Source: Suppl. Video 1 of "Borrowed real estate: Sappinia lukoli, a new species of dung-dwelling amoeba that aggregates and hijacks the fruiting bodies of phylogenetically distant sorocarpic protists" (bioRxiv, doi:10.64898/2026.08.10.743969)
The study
The authors describe Sappinia lukoli, a new amoeba (Amoebozoa) isolated from cattle dung. They characterise its cell shape, its SSU rRNA phylogeny, its feeding and its behavior on dung, including alongside other dung protists.

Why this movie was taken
It is part of the basic description of how the amoeba behaves on its natural substrate. It shows the end of a dung fiber at the edge of culture dung, in a culture 3-4 days old. The strain is maintained on sterilized cow dung with the protist Sorodiplophrys stercorea, with E. coli also supplied; the label in the frames names only Sappinia lukoli. Individual cells (about 19-28 µm long when moving on glass) may be hard to resolve. Single panel, color stereomicroscope view with no fluorescent marker or stain, so colors are not reporters. One picture was taken every 15 s, played at 30 frames per second; about half the file's frames may be repeats. The printed clock runs from 00h:00m to 02h:53m. Scale bar 300 µm.

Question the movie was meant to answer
What do the amoebae do at the end of a dung fiber over about three hours, and does the material there change in shape, size or surface?

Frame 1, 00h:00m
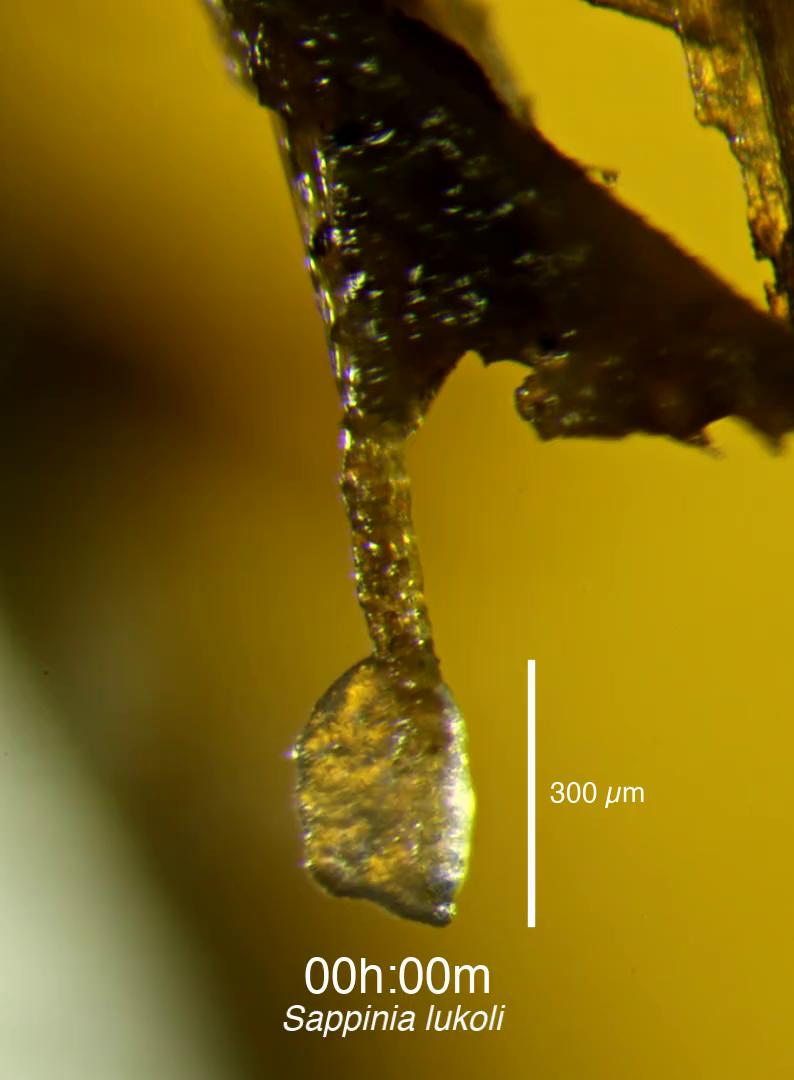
*Sappinia lukoli* is a flattened, crawling amoeba that lives on dung, and the actin cytoskeleton probably drives its locomotion, as in other amoebozoans. On this substrate amoebae can graze bacteria, including the supplied E. coli, and the study reports that they also eat *Sorodiplophrys*, a protist that itself aggregates. Other *Sappinia* species raise single cells off the dung as "standing amoebae". The study describes bodies like the one here as aggregates of *S. lukoli*, built of cells wrinkled like crumpled paper and packed with few gaps. The movie asks whether amoebae at an exposed fiber end stay put, move about or reshape what is there together.

At the start, a body about 300 µm long and 200 µm wide already hangs from a fiber well under half its width, so the gathering began before filming. It would hold many cells, since each is only 19-28 µm long when moving on glass. Its coarse, mottled surface, angular free end and small points along the margin fit packed, wrinkled cells better than a plain water drop, which surface tension would round. The glistening fiber suggests a wet film through which cells could crawl. No individual amoeba can be identified in the mass, slime or *Sorodiplophrys* could be mixed in, and one frame cannot show whether it is alive. Well away from it, a squat, cell-sized projection sticks out from the dung edge; it could be a single amoeba or debris.

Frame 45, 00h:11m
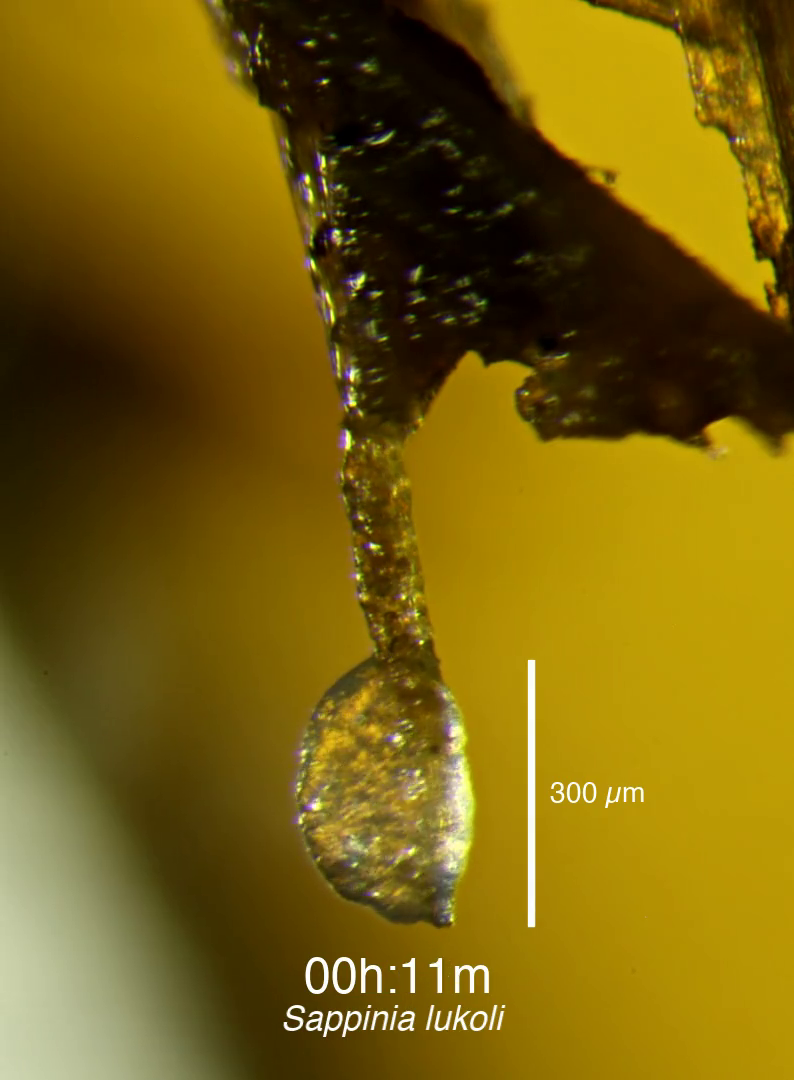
The mass is remodelling itself within minutes, so most of it is soft and mobile, not a rigid dung fragment. Its free flank loses its small points and its lower corner. The concave edge beside that corner fills outward, leaving one smooth curve that ends in a small nub. Length and attachment barely change while the dung and fiber above stay still, so material has been redistributed with little sign of net growth or loss.

The coarse surface patches also break up and rearrange into finer grain: after about two minutes less than half of the pattern's correlation with itself is left, and after ten almost none, while the dung's pattern is unchanged. This pace fits packed amoebae shifting past one another, since a single *S. lukoli* cell in the study's feeding movie crawls on agar at nearly 20 µm per minute, close to one body length. Actin probably drives the movement, while adhesion or a shared water film holds the cells together. Surface tension alone could round a viscous slime, and a changing water film could alter the mottling, so this supports a living mass without proving it. The angular end I used against a water drop proved temporary, which weakens that argument. The persistent nub may mark the fiber's buried tip.

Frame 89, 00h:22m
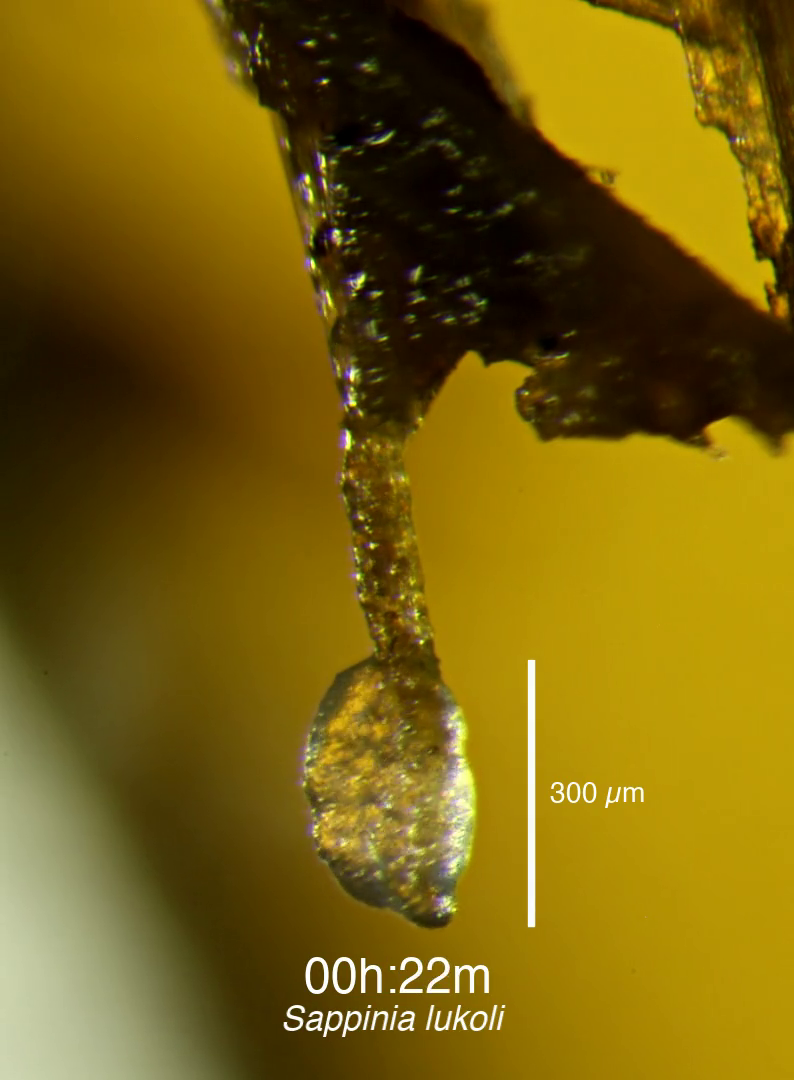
The mass keeps reshaping itself, but it no longer simply smooths, which favours internally driven movement. Its even outer curve becomes slightly uneven, with shallow dents along that flank and a notch in the opposite margin above a bulge. The lower part draws in slightly while the end nub thickens into a rounded lobe. A passive viscous drop should keep losing such irregularities, whereas crawling cells that pull on neighbours and shift position could create them. Uneven drying could also dent the surface, so this strengthens the case for a living aggregate without settling it.

The surface pattern turns over within a few minutes, while the dung and fiber stay fixed. Amoebae probably exchange places, perhaps by actin-driven crawling, although single cells remain unresolved. Overall length barely changes, so local rearrangement is clearer than net arrival or departure. Because the nub itself changed shape, it cannot be only a bare fiber tip, as I suggested; soft material at least coats it.

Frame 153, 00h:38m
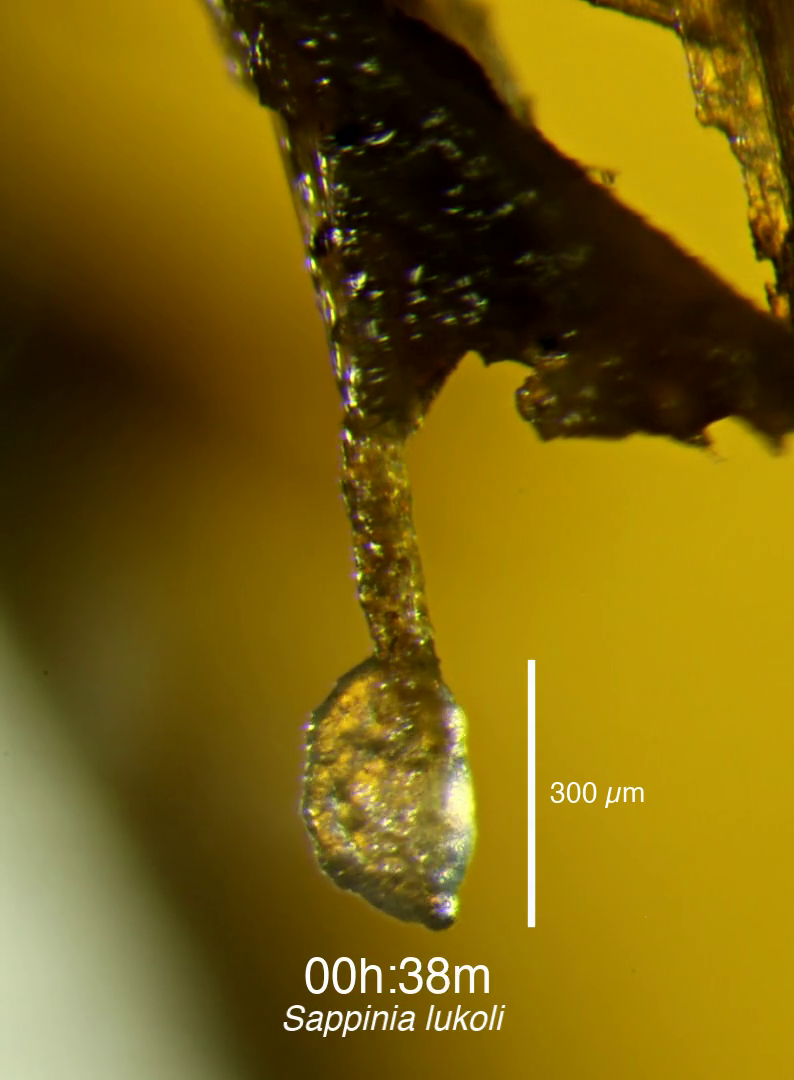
The mass keeps churning while holding its overall size, which suggests that its amoebae are swapping places without scattering. Along the flank away from the glare, a corner and a notch form and then fill within about ten minutes, leaving a more continuous lower curve and a slight shoulder nearer the fiber. One-way drying would not readily refill dents, so I now give that explanation less weight. Cells probably crawl by actin-driven protrusion, pushing the margin out in one place and drawing it in at another, while adhesion or a shared water film keeps them together.

The surface ends coarser, with rounded bumps and dark gaps. Some bumps are roughly the size of single amoebae, but none can be followed as a cell. The end nub stays in place, now more knob-like, so it may be soft material held on something fixed. Nothing shows net arrival, departure or elongation, and no cell-sized body is seen travelling the lower fiber to or from the mass.

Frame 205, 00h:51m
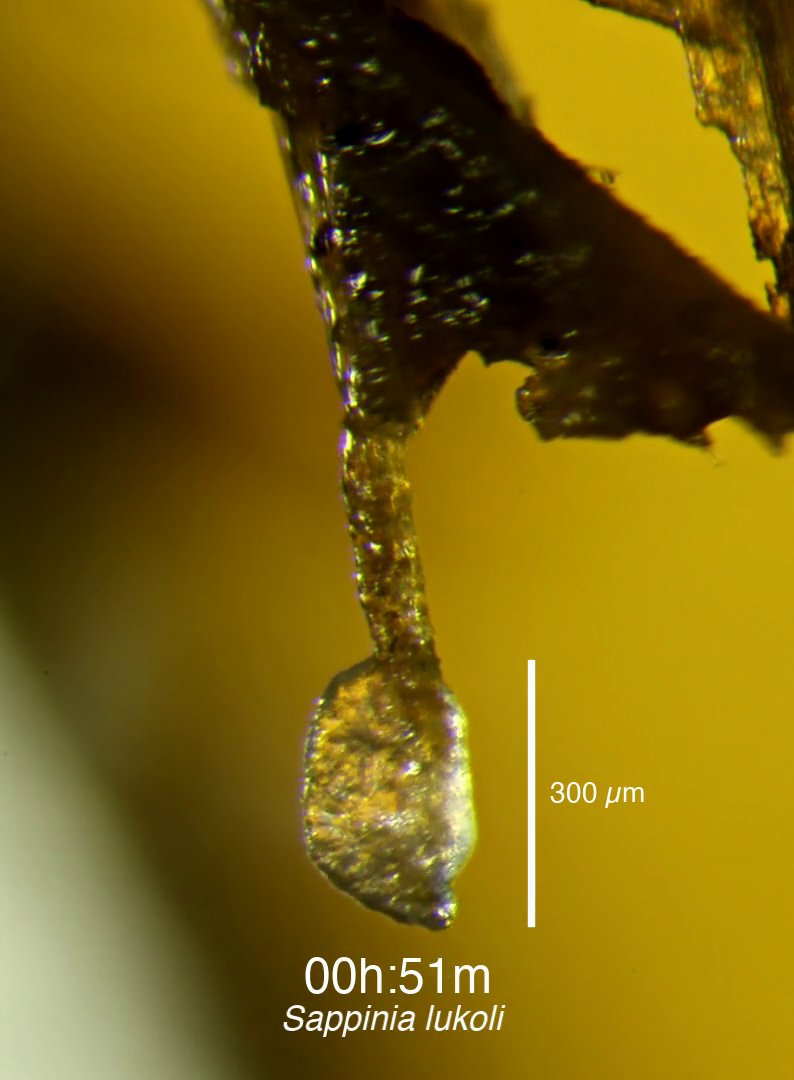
The mass keeps rearranging itself while staying the same length and anchored to the fiber, as a cohesive group of amoebae would if cells slid past one another without dispersing. Its flank away from the glare loses small dents and becomes straighter, turning into a slanting lower edge, while the opposite margin bulges lower and leaves a sharper notch above the nub. Opposing changes at similar overall size again suggest redistribution rather than growth.

The rounded bumps give way to finer, oblique streaks, especially in the lower part. These may be elongated, partly aligned cells or folds in a shared surface film; the movie cannot separate them. Turnover is uneven: a dark hollow near the fiber lasts several minutes while the texture around it changes, perhaps where material drapes over the buried fiber. The nub also holds its position, supporting a fixed anchor there, though single cells in the mass remain unresolved.

On the dung edge away from the mass, the squat projection seen at the start has by now drawn out into a thin stalk about 25 µm long with a small, broader tip. Debris would not thin this way; one amoeba standing off the dung, as in other *Sappinia* species, would.

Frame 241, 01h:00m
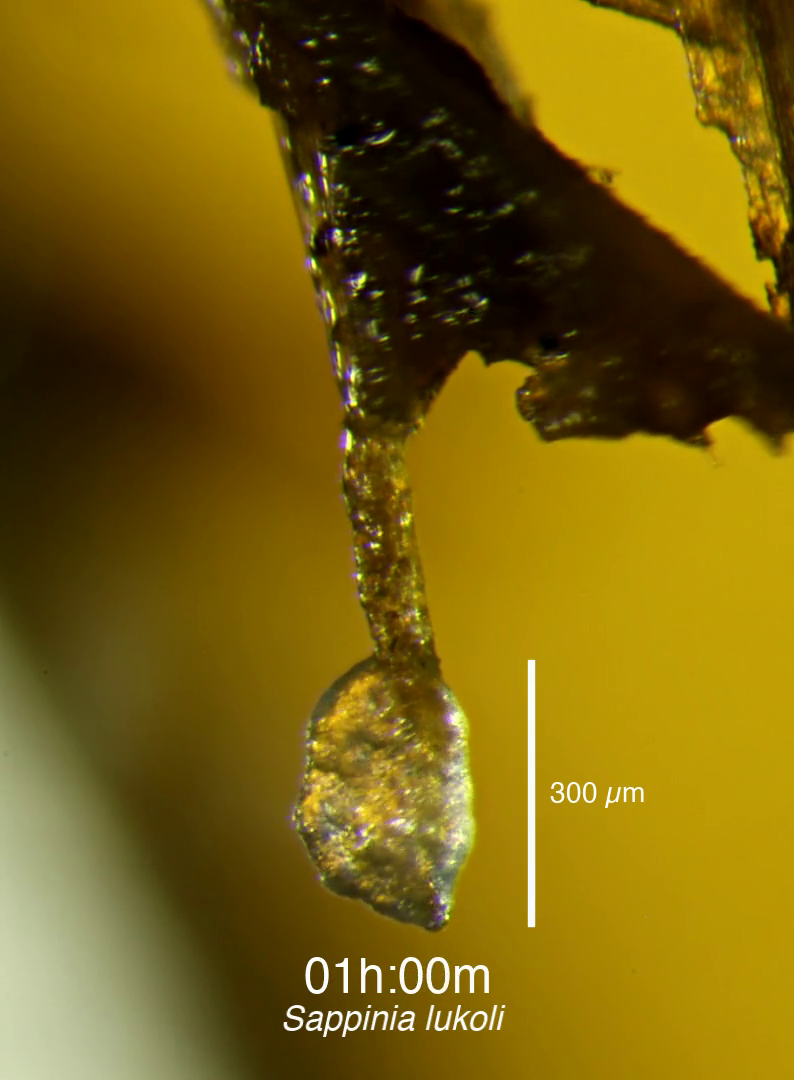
The mass pushes part of its margin outward while drawing in elsewhere, as expected if amoebae make up much of it and crawl against a shared, cohesive boundary. From about 00h:54m the flank away from the glare sharpens into a small corner, which persists to the end of the interval. It projects only about 10 µm, less than one crawling cell's length, so a few amoebae pressing outward could make it. Below it, the smooth slanting edge becomes stepped. Surface tension would flatten such a point in a passive drop, though stiff slime or a buried particle could hold it.

On the opposite side, the notch above the nub opens into a gentler taper and the nub narrows, so soft material there has been redistributed while the tip stays nearly in place. The oblique streaks give way to coarser bumps and hollows, so any cell alignment was short-lived. Overall length and attachment hold, again showing no clear net arrival or departure.

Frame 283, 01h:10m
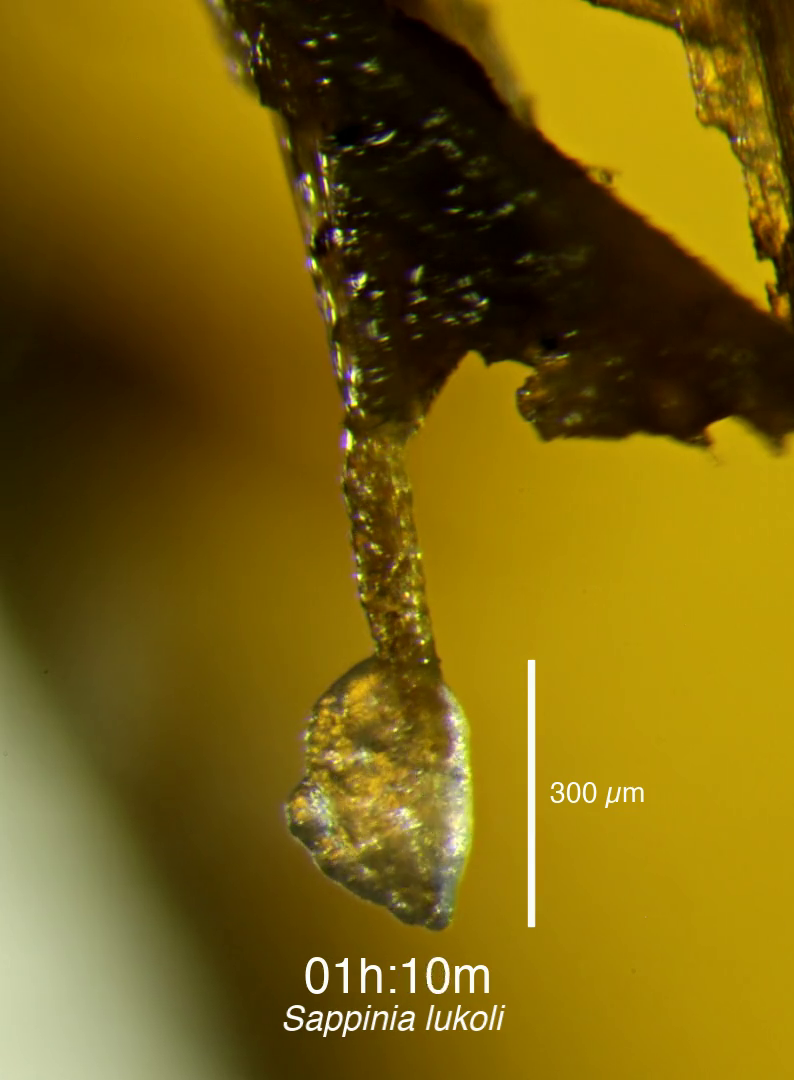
The mass is now gathering a local group of cells at its margin: the small corner grows into a rounded knob. The corner holds for the first few minutes, broadens from about 01h:05m, then rounds off as a dent deepens above it. The knob is roughly 50-70 µm across and stands some 25 µm beyond the flank above it, so it could hold many cells, more than the few I first proposed. Cells probably crawl into it while cohering with their neighbours, although a buried particle being pushed outward could look similar.

Meanwhile a glinting, cell-sized body travels down the fiber toward the mass, along the margin on the glare side. Between about 01h:01m and 01h:06m it covers roughly 90 µm at nearly 20 µm per minute, the crawling speed of a free *S. lukoli* cell, before it is lost near the junction. It is probably an amoeba arriving, though its shape is not resolved.

Below the knob, the flank draws in and straightens, which suggests that cells moved away from there, perhaps some into the knob. Fine, bead-like grains appear near the upper flank, smaller than a crawling amoeba, so they need not be individual cells. Overall length, fiber attachment and the dark hollow persist, so one arrival makes no visible difference to size.

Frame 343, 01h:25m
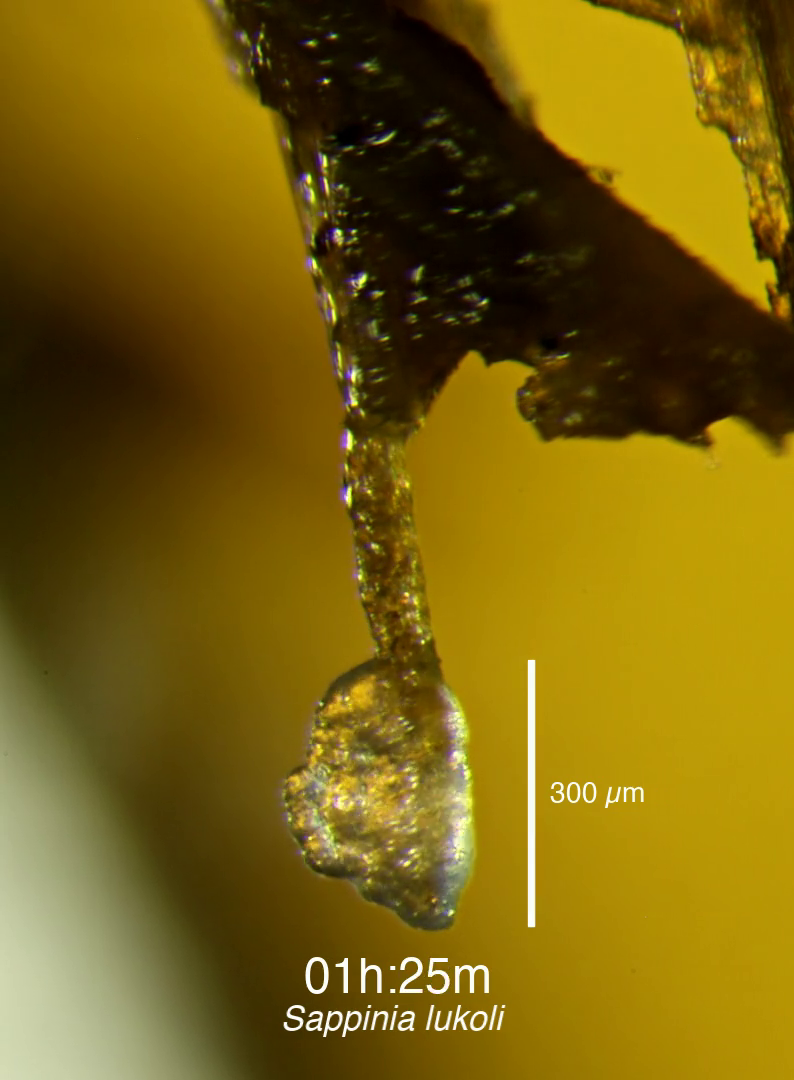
The mass is taking in cells from the fiber while its local bulge spreads along the margin. A dark, rounded bump about 20 µm long, the size of one amoeba, creeps down the fiber edge on the free-flank side from about 01h:11m. It covers over 100 µm at roughly 10 µm per minute, reaches the junction at about 01h:23m and merges with the mass. It bulges some 5 µm beyond the fiber's outline, so it is a body and not only a moving glint. A second, faster one runs down the opposite edge at about 25 µm per minute until 01h:13m. These are probably crawling *S. lukoli* cells joining the group.

The knob first loses its sharp boundary, blending into its surroundings by about 01h:15m-01h:18m while a small point remains at its outermost part. The flank below then fills out, and by 01h:25m a broad lobe, roughly 120 µm along the margin, is set off by a groove on its inner side and a notch toward the end nub. Its outward reach barely changes, so material has probably moved sideways along the edge, which makes a mobile group of cells more likely than a buried particle.

The surface becomes more finely grained and the end nub blunter. Length and fiber attachment hold, so arrivals this sparse do not visibly enlarge the mass, and no cell within it can be followed.

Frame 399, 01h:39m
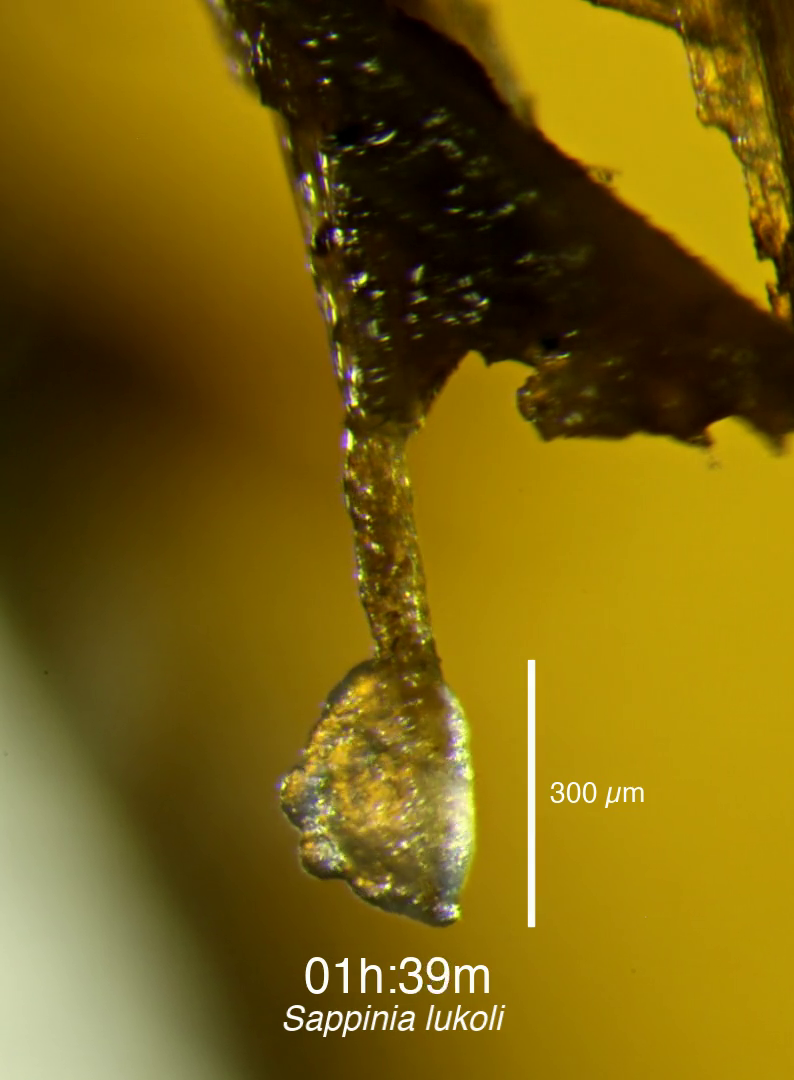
The mass is dividing its broad marginal lobe into two rounded knobs, as would happen if the amoebae there crawl apart in two cohesive groups. The lobe is still continuous at 01h:28m, but a dent appears midway along it by about 01h:32m. That dent deepens until the knobs stand clear, each roughly 50-70 µm across and large enough to hold several cells or more. Surface tension alone should merge neighbouring bumps, and one buried particle could not split this way, so active sorting is the better explanation. A thinning slime film uncovering two lumps remains possible.

The lobe's outward reach again barely changes, so the knobs form mainly by drawing in material between them, not by growing outward. Meanwhile the lower edge fills into a straighter slope and the end nub narrows to a small tip.

Another cell-sized glint moves down the glare-side edge of the fiber toward the mass from about 01h:31m to 01h:38m, covering some 120-140 µm at about 20 µm per minute. It is probably another amoeba on its way in. The mass keeps its length and attachment, so internal exchange still dominates what is visible.

